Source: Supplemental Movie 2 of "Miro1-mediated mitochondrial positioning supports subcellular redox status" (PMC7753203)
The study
The authors image living mouse embryonic fibroblasts (MEFs) with and without Miro1, a mitochondrial outer-membrane protein that links mitochondria to microtubule motors, and measure hydrogen peroxide (H2O2) in different parts of the cell.

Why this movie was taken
It follows mitochondria and H2O2 together over time; the text mentions no drug for this experiment. Left panel (+/+): Miro1 +/+ MEFs. Right panel (-/-): Miro1 -/- MEFs. Cells were transfected with HyPer7, an H2O2 biosensor present in cytosol and nucleus, shown as the ratio of emission after 470 nm and 395 nm excitation; a higher ratio means more oxidised probe. No colour key is given; blue through green to yellow is presumably low to high. Mitochondria, stained with MitoTracker Deep Red, appear as the red overlay, which can look orange or pink over HyPer7. Cells without HyPer7 may show only mitochondria. Widefield fluorescence, 40x objective, one image per minute; printed clock 0 to 19 min. No scale bar is visible.

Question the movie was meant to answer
How do the position of mitochondria and the HyPer7 signal relate across the cell over time, and does this differ between the two genotypes?

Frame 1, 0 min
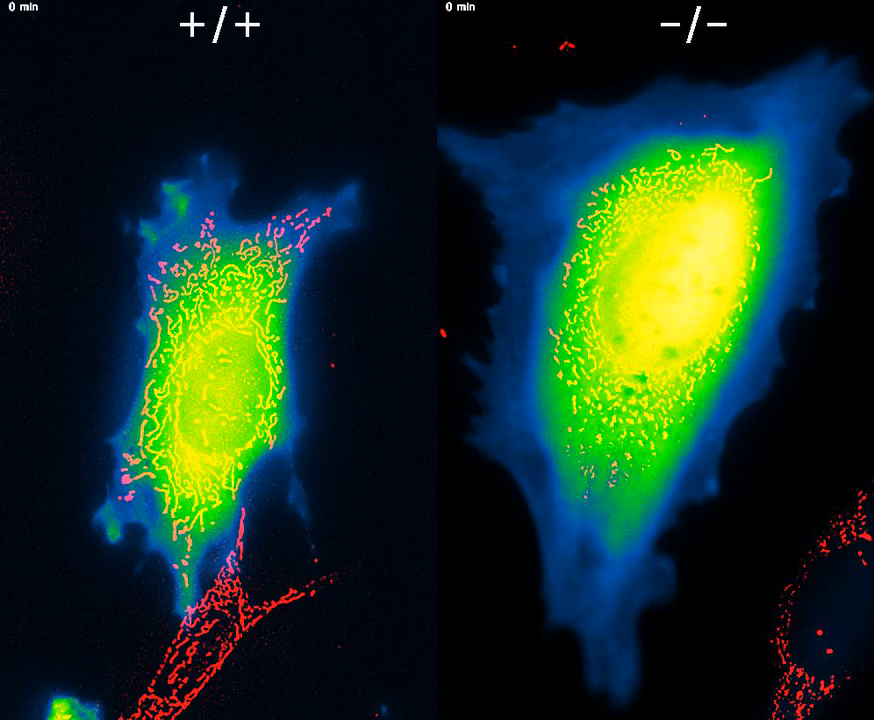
Each fibroblast spreads its mitochondria along microtubules, and Miro1 on the outer membrane helps couple them to kinesin and dynein. Respiring mitochondria release superoxide that becomes H2O2; models predict that peroxiredoxins consume it fast enough to confine it to microdomains around its source (PMC10829873). Mitochondrial position could therefore set where cytosolic proteins, including those controlling adhesion and protrusion, are oxidised. Deleting Miro1 tests this, with HyPer7 reporting the balance between probe oxidation and reduction.

At the start, the Miro1 +/+ cell carries long tubules around its nucleus and sends them into an upper protrusion and the narrow tail. The -/- cell keeps fragments and short curved tubules, traced at roughly half the +/+ length, around its nucleus and leaves its broad lamella and tail nearly empty. HyPer7 is most oxidised centrally in both cells and falls toward the edge; the -/- nuclear region is highest and its rim uniformly low. The +/+ tail, with a chain of the cell's own mitochondria inside, reads moderately oxidised, as a local source would predict. Against this, several +/+ edge lobes read higher without mitochondria, perhaps from local oxidases, and the mitochondria of the upper protrusion lie in low-ratio cytoplasm. Small vacuole-like voids in the -/- cell also read low, so probe amount or cell thickness may leak into the display. The strand beside the +/+ tail probably belongs to an untransfected neighbour. One cell per genotype cannot establish a genotype effect.

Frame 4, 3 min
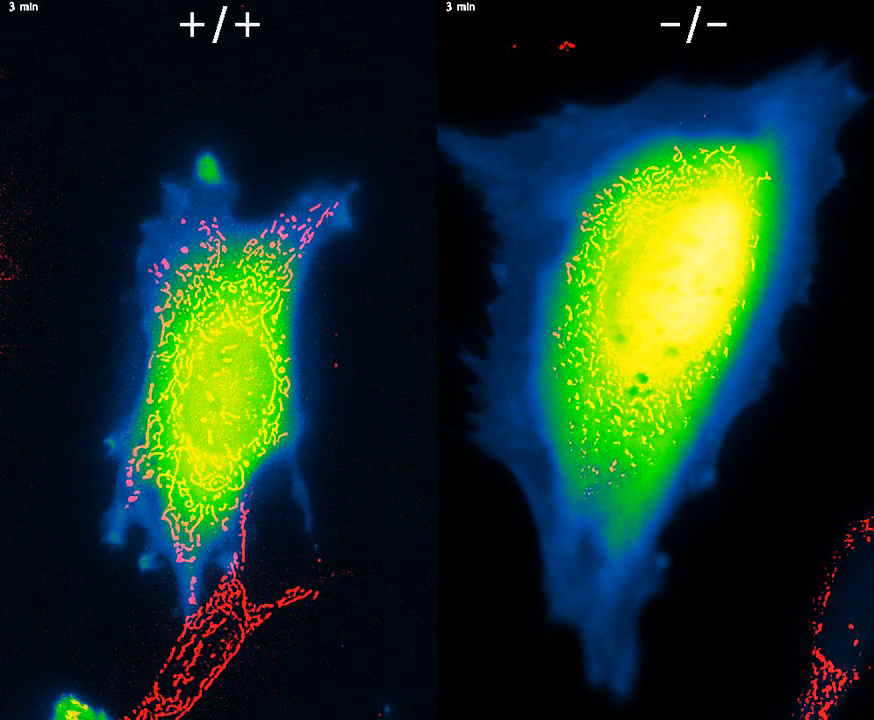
The Miro1 +/+ fibroblast remodels its edge within minutes, and most of its peripheral HyPer7 peaks move with the active lobes rather than with mitochondria. At the top, a thin projection becomes a rounded lobe whose ratio rises by 1 min and keeps climbing to 3 min, while the oxidised lobes on its left flank fade. The lower-left lobe also flares at 1 min and fades by 3 min. No mitochondria are visible in either lobe. A local oxidase at a ruffling membrane could supply the H2O2, but a fast-moving, thick ruffle could also distort the ratio if the two excitations were taken in sequence.

Mitochondria occupy the upper-right protrusion, yet its ratio stays low, so their presence alone does not produce a detectable oxidised patch. The tail behaves differently: it loses ratio as its continuous mitochondrial chain breaks into a few separate pieces. That fits a mitochondrial source, but tail cytoplasm may be thinning at the same time.

The -/- cell keeps its mitochondria around the nucleus and its rim low, while its nuclear region becomes slightly more oxidised, the opposite of its steady or slightly falling +/+ counterpart.

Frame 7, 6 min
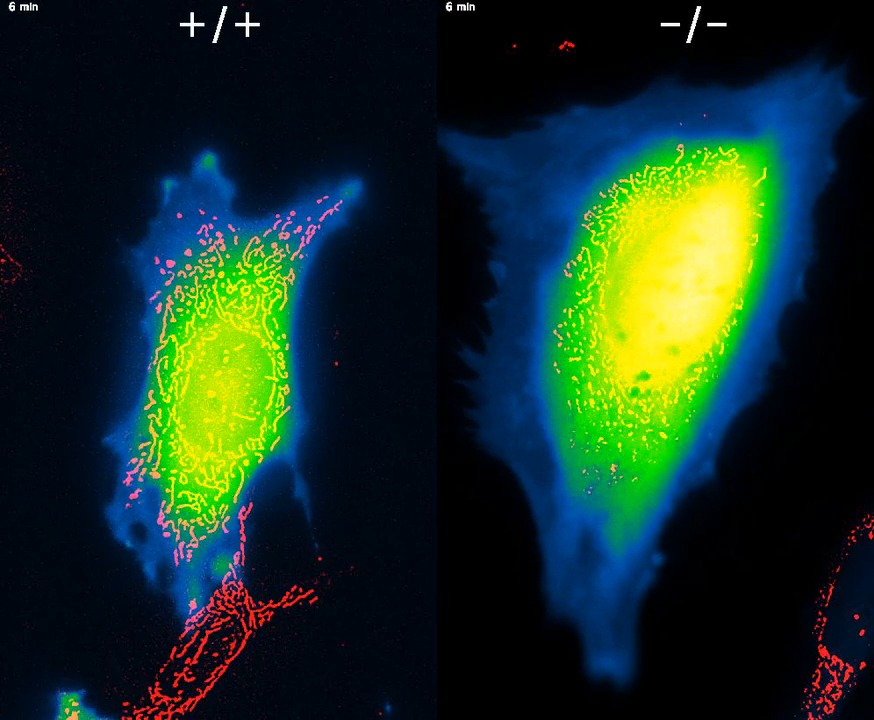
The Miro1 +/+ fibroblast keeps turning over its protrusions, and its peripheral HyPer7 peaks prove short-lived. The top lobe shrinks and loses most of its high ratio by 5 min, then recovers slightly at 6 min. At the lower left, separate lobes spread and join around a gap, probably by actin-driven lamellar growth, while their small oxidised tips fade.

Meanwhile the tail broadens beside the untransfected neighbour, and a moderately oxidised patch appears there by 5 min and strengthens by 6 min. A mitochondrial strand, perhaps the neighbour's, lay alongside beforehand, so no mitochondrial arrival explains the timing. Local oxidase activity or a thick ruffle remains plausible. The upper-right tip also reads slightly higher just ahead of the leading mitochondria, but this change is weak.

The -/- cell keeps its low-ratio rim and oxidised centre steady, but its margin is not static: the tail tip and the upper-right corner both draw inward. The lamella is therefore retracting while its mitochondria stay central, and without any oxidised patch at the moving edge.

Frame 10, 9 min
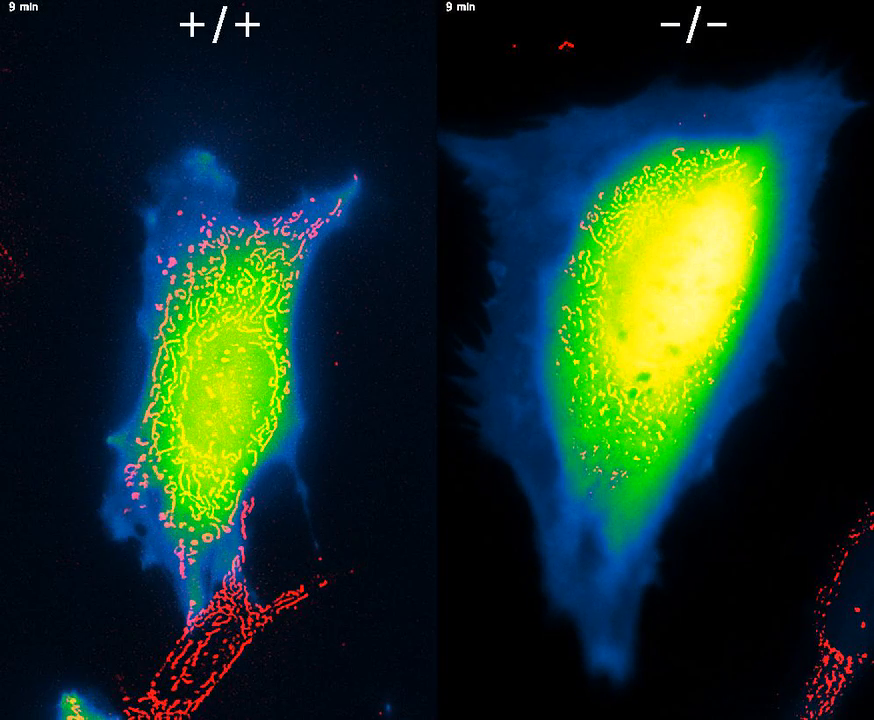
The Miro1 +/+ fibroblast carries a mitochondrion to the very end of its upper-right protrusion. The organelle's outermost position advances through 7 and 8 min and reaches the tip at 9 min, while the tip itself barely moves. This looks like outward, probably kinesin-driven, transport along microtubules. The tip's HyPer7 ratio was higher at 6 min, before arrival, then fell and only partly recovered, so a single arriving mitochondrion produces no clear oxidised patch; local peroxidases may outpace its output.

The top lobe, whose oxidised end holds no mitochondria, keeps a moderately high ratio at 7–8 min, then spreads and dims by 9 min, again tying the signal to membrane activity or thickness. In the tail, the patch beside the neighbour fades after 6 min, and a second patch brightens along the tail's axis, peaking at 8 min. MitoTracker-positive pieces sit only at the far end of this second patch, so the overlap with mitochondria is partial. A slight background haze over the +/+ cell at 9 min makes its faint edge values less reliable.

The -/- cell keeps drawing in its tail and upper-right corner. Its mitochondria stay out of the rim, which remains low, while its nuclear region edges up slightly.

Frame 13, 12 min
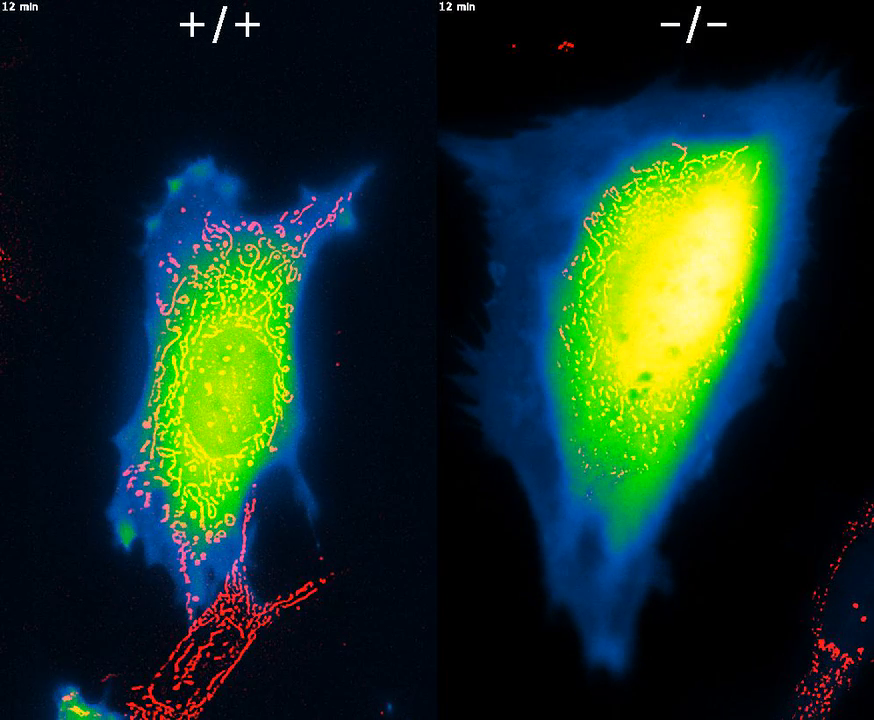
The Miro1 +/+ fibroblast now extends the protrusion that its mitochondria had already entered. The tip broadens into a small fan by 11 min, then sends out a narrow spike and a side lobe by 12 min, probably through actin assembly. The leading mitochondria sit at the tip at 10–11 min but lie farther back at 12 min, as the spike grows forward, so they are not simply carried by the advancing membrane. Their earlier arrival could have supplied local ATP or H2O2, but one sequence cannot show cause.

The side lobe reads moderately oxidised beside the mitochondria, the closest match in this protrusion so far. Against a general rule, stronger patches appear in the top lobe's left shoulder at 11 min and at the lower-left edge at 12 min, neither with a mitochondrion inside. Ruffle thickness or local oxidases still fit these better.

The +/+ nuclear ratio drifts slightly lower, while the -/- nuclear ratio reaches a modest peak. The -/- margin keeps retracting as a whole, so piling of cytoplasm at the centre could contribute to its rise. In the -/- cell, short tubules reorient at the edge of the mitochondrial cluster, so some movement persists without Miro1; directed runs are likewise reduced rather than abolished in other Miro1-knockout MEFs (PMC5793800). None clearly enters the low-ratio rim.

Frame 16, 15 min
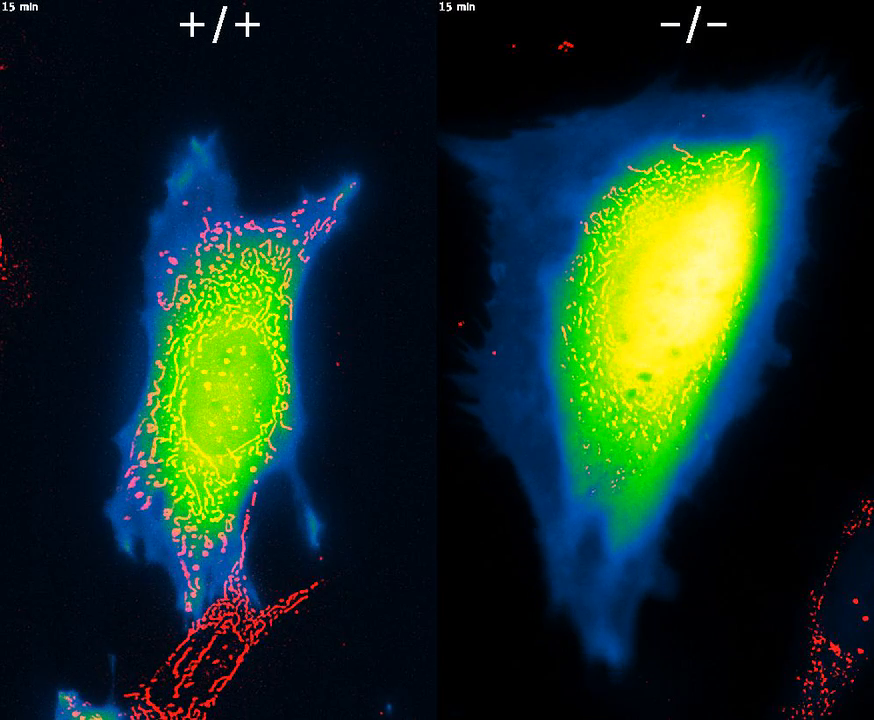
The Miro1 +/+ fibroblast now shifts its protrusive effort: the top lobe lengthens into a point while the upper-right protrusion retracts its spike and side lobe. Before it goes, the side lobe becomes more oxidised at 13 min, just as a mitochondrial tubule abuts it, then shrinks at 14 min and is gone by 15 min. This is the best local match with a mitochondrion at the edge, but the signal ends with the lobe while mitochondria remain at its former base, so membrane retraction explains the loss as well. The tip withdraws back toward the leading mitochondrion, which has moved slightly outward, and reads a little higher there, but earlier changes at this site did not last.

The top lobe's weak oxidised patches move between its flanks and its new point, while the few small MitoTracker-positive bodies in its base stay apart from them. In the tail, mitochondria have gathered and the ratio is again slightly raised around them. The thin process on the lower right loses its far thread, thickens into a club and reads slightly higher, as a thickness effect could produce.

The -/- cell keeps its mitochondria central and its rim low, and its retraction slows. Two spots near its left margin appear only at 15 min, too briefly to count as transport.

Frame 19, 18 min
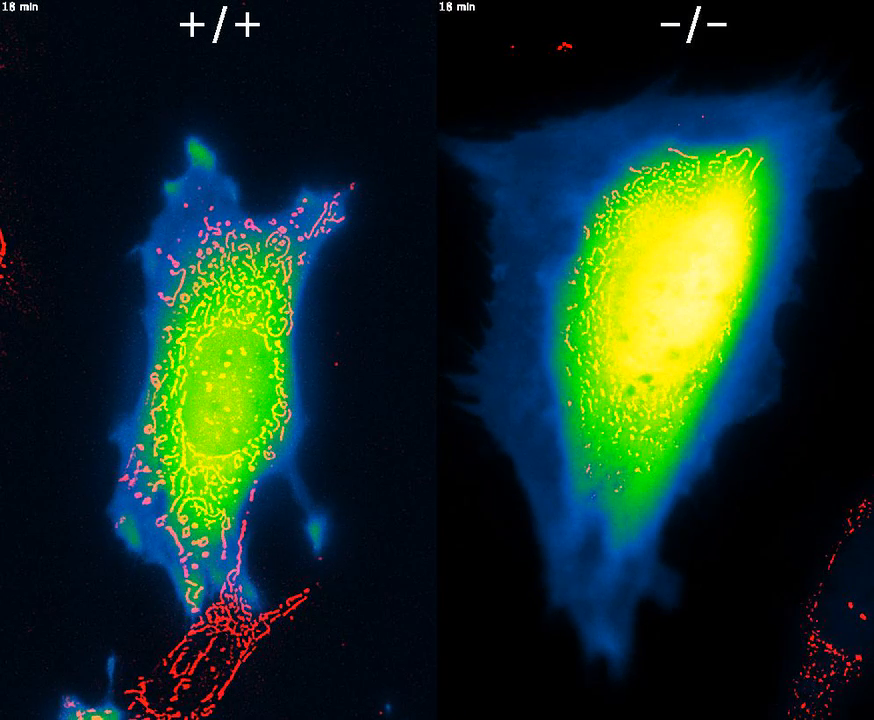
The Miro1 +/+ fibroblast concentrates its strongest peripheral HyPer7 oxidation at the top lobe's end, where no mitochondria are visible. The lobe's point becomes clearly oxidised by 16 min, stays so at 17 min and rounds into a necked knob by 18 min, when a second patch appears on the left flank. A few small MitoTracker-positive bodies lie in the lobe's base, behind the knob. A local oxidase, or thickening as the membrane folds back, probably explains this better than mitochondrial delivery.

The upper-right protrusion shows the converse: it broadens by a new side lobe while mitochondria fill it and one reaches its thinning tip. Its ratio stays mostly low, apart from a faint rise where a tubule enters the side lobe at 17 min. The tail gives a positive match: its tip region reads moderately oxidised at 16–18 min with several of the tubules inside it. The lower-left lobe regains a moderate patch, with a small MitoTracker-positive object at its border.

The -/- cell pushes a small lobe from its upper-right margin at 17–18 min, yet this reads low and receives no mitochondria, so protrusion alone does not raise the ratio. The two left-margin spots are gone by 16 min, so they mark no lasting delivery to the rim.

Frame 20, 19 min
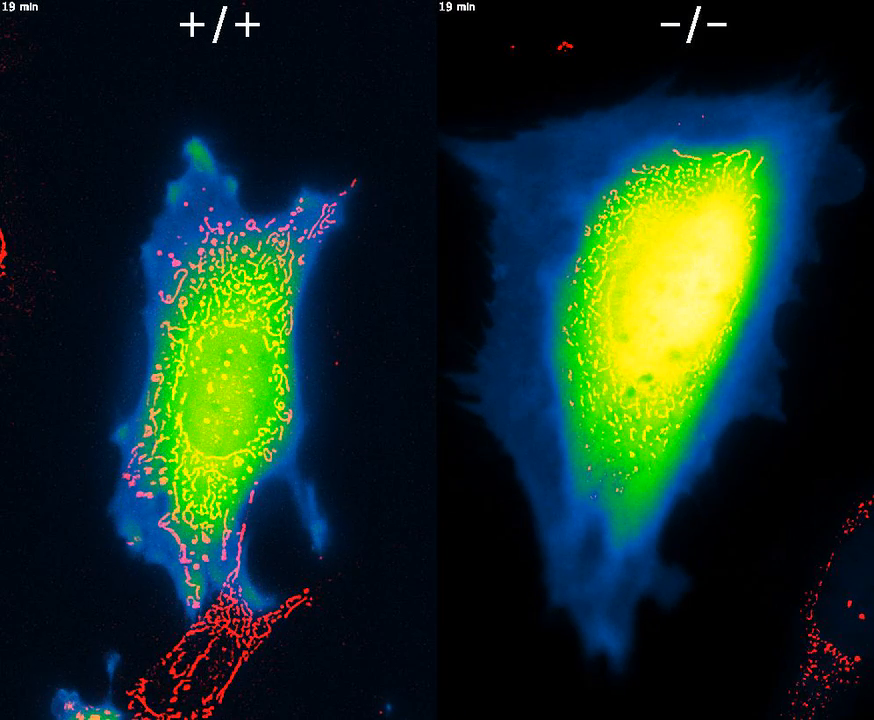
The Miro1 +/+ fibroblast keeps reshaping its edge, and its local oxidation shifts again within a minute. The top knob dims a little but stays well above its surroundings, a new small patch appears on the lobe's right shoulder, and the lower-left lobe fades. Small MitoTracker-positive objects lie within or beside the lower-left patch as it dims, so nearby mitochondria do not sustain it. The lower-right club spreads back along its process and dims as it thins, which favours a thickness contribution. The tail keeps its mitochondria and moderate ratio, and its foot fans out further beside the neighbour with only a modest rise.

The -/- cell rounds out its upper-right lobe and widens a lobe near the tail; both stay low and free of mitochondria. They reverse little of a retraction that has cost the cell about 6% of its spread area since the start.

Over the 19 min, broad distribution matches better than local position: mitochondria and high HyPer7 ratio are both central, more tightly so without Miro1. That fits mitochondrial H2O2 being confined near its source, but the thick cell centre and residual background could give a similar gradient. The nuclear ratio fell slowly in the +/+ cell and rose modestly, then eased, in the -/- cell. One cell per genotype leaves the difference suggestive.

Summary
Motor-coupled mitochondria spread along microtubules and release H2O2 that cytosolic peroxidases quickly consume, so their position could set where proteins are oxidised. The Miro1 +/+ fibroblast kept mitochondria around its nucleus, in its upper-right protrusion and in its tail. One mitochondrion reached the protrusion's tip by 9 min; the tip then fanned and spiked (11–12 min), retracted (by 15 min) and broadened again (by 18 min), while its ratio stayed mostly low. Brief oxidised patches followed remodelling edge lobes, notably the end of the top lobe (1–4, 6–8 and 16–19 min), which held no mitochondria. The tail was moderately oxidised around its own mitochondria at 0–1 and 16–19 min.

The -/- fibroblast held shorter mitochondria around its nucleus throughout. Tubules at the cluster's edge reoriented, but none visibly colonised the rim, which stayed low even in the new lobe at 17–19 min. The cell was not static: its tail tip and upper-right corner retracted and it lost about 6% of its spread area. Its nuclear ratio rose until about 11–13 min and then eased, whereas the +/+ nuclear ratio drifted lower.

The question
Partly. Across each whole cell, mitochondria and high HyPer7 ratio are both central. In the -/- cell (0–19 min) the nearly mitochondria-free rim is steadily low; in the +/+ cell mitochondria reach further and the edge is patchier. This suggests a genotype difference in distribution.

Locally the match is mixed. The +/+ tail (0–1, 16–19 min) and the side lobe (12–14 min, strongest at 13 min as a tubule abutted it) fit a mitochondrial source. Mitochondria at the protrusion tip (9, 15 and 19 min) bring no lasting oxidation, while the top lobe oxidises without them (3, 16–19 min).

A quiet -/- rim may not be a genotype trait: in the study's other movie, a -/- cell already has high-reading edge patches before the rotenone label appears. In that movie the displayed value of a whole Myc-Miro1 cell also collapses as it loses focus around rotenone addition and recovers as focus returns, which suggests that focus and cell thickness affect the display. Ratio errors at thin cell edges are a known hazard (PMC8418531). With one cell per genotype here, the movie gives no clear or causal answer.

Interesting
1. The +/+ edge lobes oxidise without visible mitochondria. Membrane NADPH oxidases could act during ruffling, or thickness and movement could distort the ratio. The patches are clear; their cause is uncertain. Test with an H2O2-insensitive HyPer7 control, a volume marker, faster excitation switching and NADPH oxidase inhibition or knockout.

2. The -/- nuclear region has the highest ratio, and it rises while the lamella retracts. Crowded perinuclear mitochondria may supply H2O2 to nuclear proteins, or reduction may be slower there; equally, retraction may thicken the cell centre. Confidence is low, although the display is not saturated there. Test with nucleus-targeted HyPer7 and a volume marker in many cells, full oxidation and reduction calibration, and Miro1 re-expression.

3. Mitochondria at the -/- cluster's edge still reorient (0–12 min). In other Miro1-knockout MEFs, directed microtubule runs fall but do not vanish, TRAK adaptors still recruit to mitochondria even without both Miros, and the actin motor Myo19 remains at normal levels (PMC5793800). Either system, or cytoskeletal flow during retraction, could move them here. The movement is fairly clear; its mechanism is a guess. Track them at seconds resolution after Miro2 or Myo19 depletion or with microtubule or actin inhibitors.

